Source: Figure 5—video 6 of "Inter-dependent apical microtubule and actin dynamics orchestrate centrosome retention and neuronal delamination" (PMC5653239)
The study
The authors use live imaging and super-resolution microscopy of chick and mouse neuroepithelium to examine how microtubules, actin and the centrosome behave in cells at the ventricular (apical) surface, and whether they have a role when new neurons detach from it.

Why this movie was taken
It is a drug-treatment test. Chick neural tubes were electroporated at Hamburger-Hamilton stage 10–12, incubated for 18 h, then cut into transverse slices and cultured. Cells carry GFP-GPI (cell membrane, green) and pCIG-Neurog2, which promotes neuronal differentiation and labels the nucleus (also green). The medium contains 10 µM taxol, a microtubule-stabilising drug, added at the start of imaging; separate control slices received DMSO. Cells chosen have a basally located nucleus and a long process reaching the ventricular surface. Single panel, maximum intensity projection of deconvolved wide-field images, one every 10 min; the printed clock runs from 0 to 380 min. No scale or orientation label is visible in the sample frames.

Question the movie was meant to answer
When microtubules are stabilised with taxol, what happens over time to the cell's process and its contact with the ventricular surface?

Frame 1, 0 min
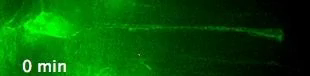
This cell is probably a newborn neuron, or a progenitor being pushed toward that fate by Neurog2, and it still spans much of the neuroepithelium. Its soma and nucleus lie basally, where the GFP signals from membrane and nucleus merge. A slender apical process runs to the ventricular surface and widens there into an endfoot, which would normally be held to its neighbours by cadherin-based junctions backed by an actin cable. The process dims close to the soma, so its continuity there is inferred. Short, thin membrane strands near the basal side of the soma may be its own protrusions or belong to neighbours.

In earlier work on chick spinal cord, such neurons left the ventricle by apical abscission: actomyosin constricted the process just below its tip, the tip was shed with the ciliary membrane, and the rest withdrew while keeping the centrosome. Microtubules run along the process, but GFP-GPI shows neither them nor actin, only the membrane's shape. Taxol suppresses microtubule turnover, so the experiment asks whether constriction, abscission and withdrawal need dynamic microtubules.

Now, as the drug goes in, the process is extended and its endfoot flared, with no obvious narrowing beneath it. The cell appears still attached, a pre-abscission baseline rather than a taxol effect.

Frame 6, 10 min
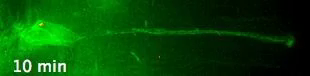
The cell still spans from its basal soma to the ventricular surface, with no break or withdrawal in the first 10 min of taxol. The soma now tapers into a thin process that can be followed almost continuously to the endfoot, supporting the continuity that was only inferred before. Along part of its length the process shows two parallel membrane edges, as expected of a narrow tube labelled by GFP-GPI.

The main change is at the apical end, where the broad flare has become a compact knob on a slimmer shaft. The cell may be shrinking its apical contact, perhaps through actomyosin tension, but a single interval cannot establish abscission-type constriction. The process also spans slightly farther between soma and tip, while nearby structures move differently, so the slice may be settling or tilting, which could itself alter the endfoot's profile. Taxol may still be penetrating the tissue, so I would not attribute this change to microtubule stabilisation yet.

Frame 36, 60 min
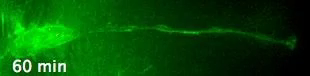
The cell keeps its ventricular attachment through the first hour of taxol: the soma stays basal, and the endfoot neither withdraws nor sheds a visible tip. The endfoot is still compact at 20-30 min, then spreads again from 40 min, and by 60 min it is a splayed, almost forked foot on a slender shaft. The compact knob at 10 min was therefore transient, which weakens my suggestion that it marked a shrinking apical contact.

The process itself is remodelling. From 20 min its fairly even double outline gives way to gentle bends and small loops or swellings, one holding its position midway along. These could be membrane folds, trapped cargo or slack in the shaft; altered microtubule organisation under taxol is possible, but GFP-GPI cannot show it. The stretch beside the soma has faded, probably because it is thin or out of focus rather than severed.

Basally, membrane projections reshape between frames, suggesting continued protrusive activity, although neighbours may contribute. Persistent attachment this early does not yet show that abscission is blocked.

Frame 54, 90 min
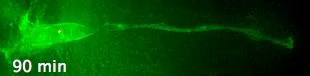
The cell stays attached to the ventricular surface at 90 min of taxol, with no lasting constriction, shed tip or withdrawal. Its endfoot spreads into a flat plate at 70 min, then narrows modestly to a blunt foot by 90 min, so the apical contact keeps changing shape without letting go.

The fading beside the soma was not a break: at 70 and 80 min a fine membrane thread joins soma and process, although it is hard to follow again at 90 min. The soma meanwhile lengthens into a spindle tapering toward the ventricle, perhaps because cytoplasm or the nucleus shifts along the axis, or because the cell tilts.

The process develops a broader, double-edged stretch short of the endfoot, while its midway loop flattens. Membrane or cytoplasm may be redistributing along the shaft; whether stabilised microtubules drive this cannot be told from GFP-GPI. Basally, a projection beside the soma lengthens, blunts and sharpens again, so membrane remodelling continues under the drug, though a neighbour could own it.

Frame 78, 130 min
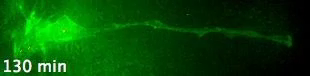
The cell remains anchored at the ventricular surface after 130 min of taxol. Its endfoot holds position as a flat, plate-like foot, and no tip is shed. The shaft just behind it looks slender at 100-120 min, but by 130 min it again widens toward the foot, so this was not progressive abscission-type constriction.

The soma loses its spindle shape, becoming shorter and more angular by 130 min. That reverses the earlier elongation, perhaps through nuclear repositioning, cortical tension or tilt. A fine thread again links it to the process, further evidence against a break.

The double-edged swelling behind the endfoot moves basally: between 90 and 120 min it goes from about 0.3 to 0.4 of the way from the foot to the midway loop. The foot itself stays put, so membrane or contents are probably travelling along the shaft while the whole process does not retract. The midway loop, by contrast, becomes compact again where it was, and a small kink appears farther apically by 130 min. Basal projections keep reshaping, so the cell or its neighbours remain active. Attachment is consistent with impaired detachment under taxol, but this cell might simply not have begun abscission.

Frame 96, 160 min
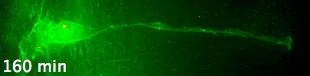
The cell keeps its ventricular attachment through 160 min of taxol, with no shed tip or retraction. The endfoot remains a flat plate, marginally narrower at 160 min than at 150 min. The shaft behind it is slim but unbroken, and without a progressively tightening neck there is still no sign of abscission.

The soma changes from angular to a smoother ovoid by 160 min, and the process now runs visibly from its apical edge, strengthening the case for continuity. Tension, nuclear movement or tilt could each explain the rounding.

Along the process, the small kink is gone by 140 min. The double-edged swelling is conspicuous at 150 min, nearly halfway from the foot to the midway bulge; at 70 min it lay only about a quarter of the way, so it is probably the same swelling carried farther basally. It then flattens. The midway bulge stays in place throughout, so it looks like a stable fold or local widening, unlike the swelling that moves.

Basally, upright projections give way to a broader, membrane-outlined fringe, perhaps a spreading protrusion, though neighbours may contribute. Membrane remodelling therefore continues under taxol while the apical contact holds.

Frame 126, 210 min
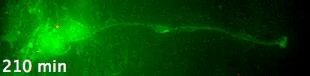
The cell stays attached to the ventricular surface through 210 min of taxol, while its soma reorganises. From 180 min the smooth ovoid becomes uneven, and by 200-210 min it has a bright, rounded basal lobe and a dimmer, angular lobe that tapers into the process. The nucleus may have shifted basally, leaving cytoplasm on the apical side. Equally, an overlapping neighbour may be sliding into view, since GFP marks both membrane and nucleus and cannot separate these cases.

The process bows into a slightly wavier path, and the endfoot ends slightly closer to the soma. Measured along its bends, the process is also about 2% shorter than at 160 min, so slack alone does not explain the change; mild shortening, or tilt of the slice, is as likely. The midway bulge persists and is more compact at 210 min, again more like a stable local widening than travelling cargo.

The endfoot contracts from a broad plate to a smaller flare at 190-210 min. The shaft behind it looks very thin at 190-200 min, with a swelling just basal to it, and recovers only part of its earlier width by 210 min. No tip is shed, which fits blocked or simply uninitiated abscission.

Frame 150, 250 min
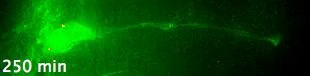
The cell still appears to hold the ventricular surface at 250 min of taxol, while its soma extends apically and its process shortens. Most of the shortening comes in a single interval, 220 to 230 min, when the endfoot moves basally by about a twentieth of the process length. The soma moves the other way, so simple sideways drift of the slice does not explain it. The length along the bends falls with the straight distance, so the process has not just bowed; tension, membrane drawn into the soma, compaction of the tissue or tilt remain possible. The endfoot stays flared on an apparently continuous shaft and no tip is left behind, so this is not withdrawal after abscission.

The soma's apical lobe brightens by 250 min, so that the soma outlines as one spindle tapering into the process. The brightest part nevertheless stays in the basal lobe, so the two lobes persist beneath the shared outline, and a basal nucleus or an overlapping neighbour both remain possible.

The midway bulge stretches out at 220-230 min yet keeps roughly its place, again suggesting a local widening. The stretch just apical to it dims, which could be thinning or defocus. Continued attachment fits impaired abscission, but a single treated cell cannot prove it.

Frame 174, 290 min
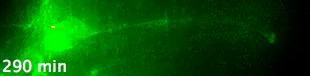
The cell's endfoot still appears to mark the ventricular surface at 290 min of taxol, while the apical half of its process fades to a barely traceable line. The fading is gradual from 250 min, and at 290 min the line is lost only just behind the foot. The endfoot spreads at 260 min, sits on a curved shaft at 270-280 min, then shrinks to a small, dim foot with a short stub behind it. Known abscission severs the process just below the tip in one place and frees an end that withdraws. Here a long stretch dims together and no retracting end is visible, so thinning or defocus is likelier than severing, although continuity behind the foot is now inferred.

The midway bulge puts out a fine side spike at 260 min, gone by 270 min, then stretches and flattens, leaving a short cross-mark by 290 min. The basal half of the process meanwhile straightens, perhaps under tension.

The soma's bright basal lobe stands out more as the apical lobe dims. Nuclear movement or an overlapping neighbour remains possible. Soma and endfoot both shift slightly basally, suggesting slice drift rather than withdrawal.

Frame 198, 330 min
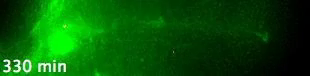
The cell appears still to reach the ventricular surface after 330 min of taxol. The apical half of its process is no brighter than at 290 min, yet a faint arc can be followed to the foot at 300-310 min and again at 330 min; at 320 min it breaks up partway. That supports thinning or defocus over severing. The endfoot keeps a small flare on a tapered shaft, without a shed tip.

Endfoot and soma draw slightly closer as the basal half of the process loses its straight, taut look and fades beside the soma. Reduced tension or mild shortening is possible, as is tilt. The midway cross-mark gives way to a double-edged swelling at 310 min, which lengthens and then regains a small spike, so this local widening persists but keeps remodelling.

The soma's bright lobe rounds while the apical lobe dims, yet the latter still tapers toward the process. The bright lobe may hold the nucleus, or be a neighbour. Fine basal strands give way to a smoother fringe. Attachment remains compatible with impaired abscission, without proving it.

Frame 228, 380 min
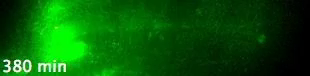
The cell's endfoot stays within a narrow range at its apical end through the last 50 min, to 380 min of taxol, without clear abscission or withdrawal. At 350 min the apical half of the process can still be followed, very faintly, from the midway swelling to a tapered foot, whereas at 340 min only its two ends show. At 360 min the foot still sits on a distinct short shaft, but the stretch basal to that is lost in haze. By 370-380 min the foot is a small rounded knob with almost no traceable shaft. A shed tip would look similar, but no retracting end appears and the midway swelling stays in place, with a spike at 370 min. Fading in a hazier, noisier image is likelier, though late severing after 360 min cannot be excluded.

The bright basal lobe steadily bulges toward the ventricle into a blunt mass, beside rather than along the process. This could be nuclear movement, but it strengthens the case for an overlapping neighbour.

Over six hours, prolonged apparent attachment with continuing membrane remodelling fits taxol impairing detachment; establishing that requires the DMSO controls and more cells.

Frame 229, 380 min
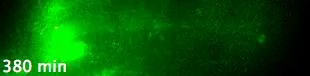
The cell has not changed: the clock still reads 380 min and this frame repeats the last time point, so no biological time has passed. The endfoot remains a small knob, the midway swelling is still faintly visible, and the bright basal mass keeps its blunt outline. The stretch behind the endfoot is no easier to follow, so the repeat cannot settle whether the shaft has faded from view or was severed late.

The state at the end therefore stands as described: at 350 min the process could still be traced faintly toward the foot, at 360 min the foot kept a short shaft, and after that attachment is inferred from the foot's nearly unchanged position since 330 min and the absence of a retracting end. That is what impaired abscission under taxol would look like, but also what a cell that never began to detach would look like.

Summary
A newborn chick neuron, or a progenitor pushed toward that fate by Neurog2, spans the neuroepithelium from a basal soma to an apical endfoot. In earlier work, such cells constrict the apical process by actomyosin, shed its tip and withdraw the rest (PMC7892903, PMC7252506). In taxol, this cell shows no such sequence. The endfoot compacts at 10 min, spreads from 40 min and stays broad until about 180 min, then shrinks in steps to a small foot. The shaft behind it thins at 100-120 min and recovers, then thins at 190-200 min and recovers only partly. A swelling travels basally along the process from about 70 to 150 min, while a midway bulge stays put to the end. The process shortens, most abruptly at 220-230 min. Its apical half fades gradually after 160 min and is barely traceable from 280 min, last detected along its length at 350 min; the foot keeps a short shaft at 360 min. By 380 min only a small, rounded foot is clear.

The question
With taxol, the process stays extended and apparently attached for most of six hours, remodelling without visible abscission or rapid withdrawal. In the study's DMSO movie the process parts from its apical tip at about 240-250 min, and by 290 min its bright free end has withdrawn far toward the soma; no such end appears here. In two other taxol movies of the study, endfeet stay on traceable shafts to 350-370 min, and one ends as a similar small knob, so fading is likelier than late severing in this cell. Late severing after 360 min still cannot be excluded, because the shaft is lost. The ventricular surface and its junctions are not labelled, so attachment is inferred from the foot. The result fits a need for dynamic microtubules in abscission, but this cell may never have begun detaching; a few example cells cannot give rates, so many treated and control cells must be scored.

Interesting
1. The apical half shortens by about 15% from 210 to 380 min, as the foot moves toward the midway bulge. Attached endfeet also recede in the DMSO movie, and two neighbouring feet recede together in another taxol movie, so the slice or its ventricular surface may be compacting; tension in the process or tilt could add to it. Confidence is high for the shortening, moderate for a tissue-wide cause. Label ZO-1 or N-cadherin and track neighbouring endfeet in 3D.

2. Two kinds of swelling behave differently: one travels basally, and the midway bulge persists and sprouts brief spikes (for example at 260, 330 and 370 min). The first may be moving membrane or cargo, the second a varicosity with disorganised microtubules or a protrusion base. Confidence is high for the behaviours, low about their content. Image tagged tubulin, F-actin and mitochondria, comparing taxol with DMSO.

3. The foot and the shaft behind it narrow together late without release. Chick endfeet normally extend lateral protrusions that need actin, are unaffected by taxol, and are withdrawn during delamination (PMC8995095). The late shrinkage could be that withdrawal, an actomyosin constriction that cannot complete, or loss of focus. Confidence is high that the foot's outline shrinks, low about its cause. Image tagged myosin light chain and F-actin at shorter intervals, with taxol washout and a myosin inhibitor.

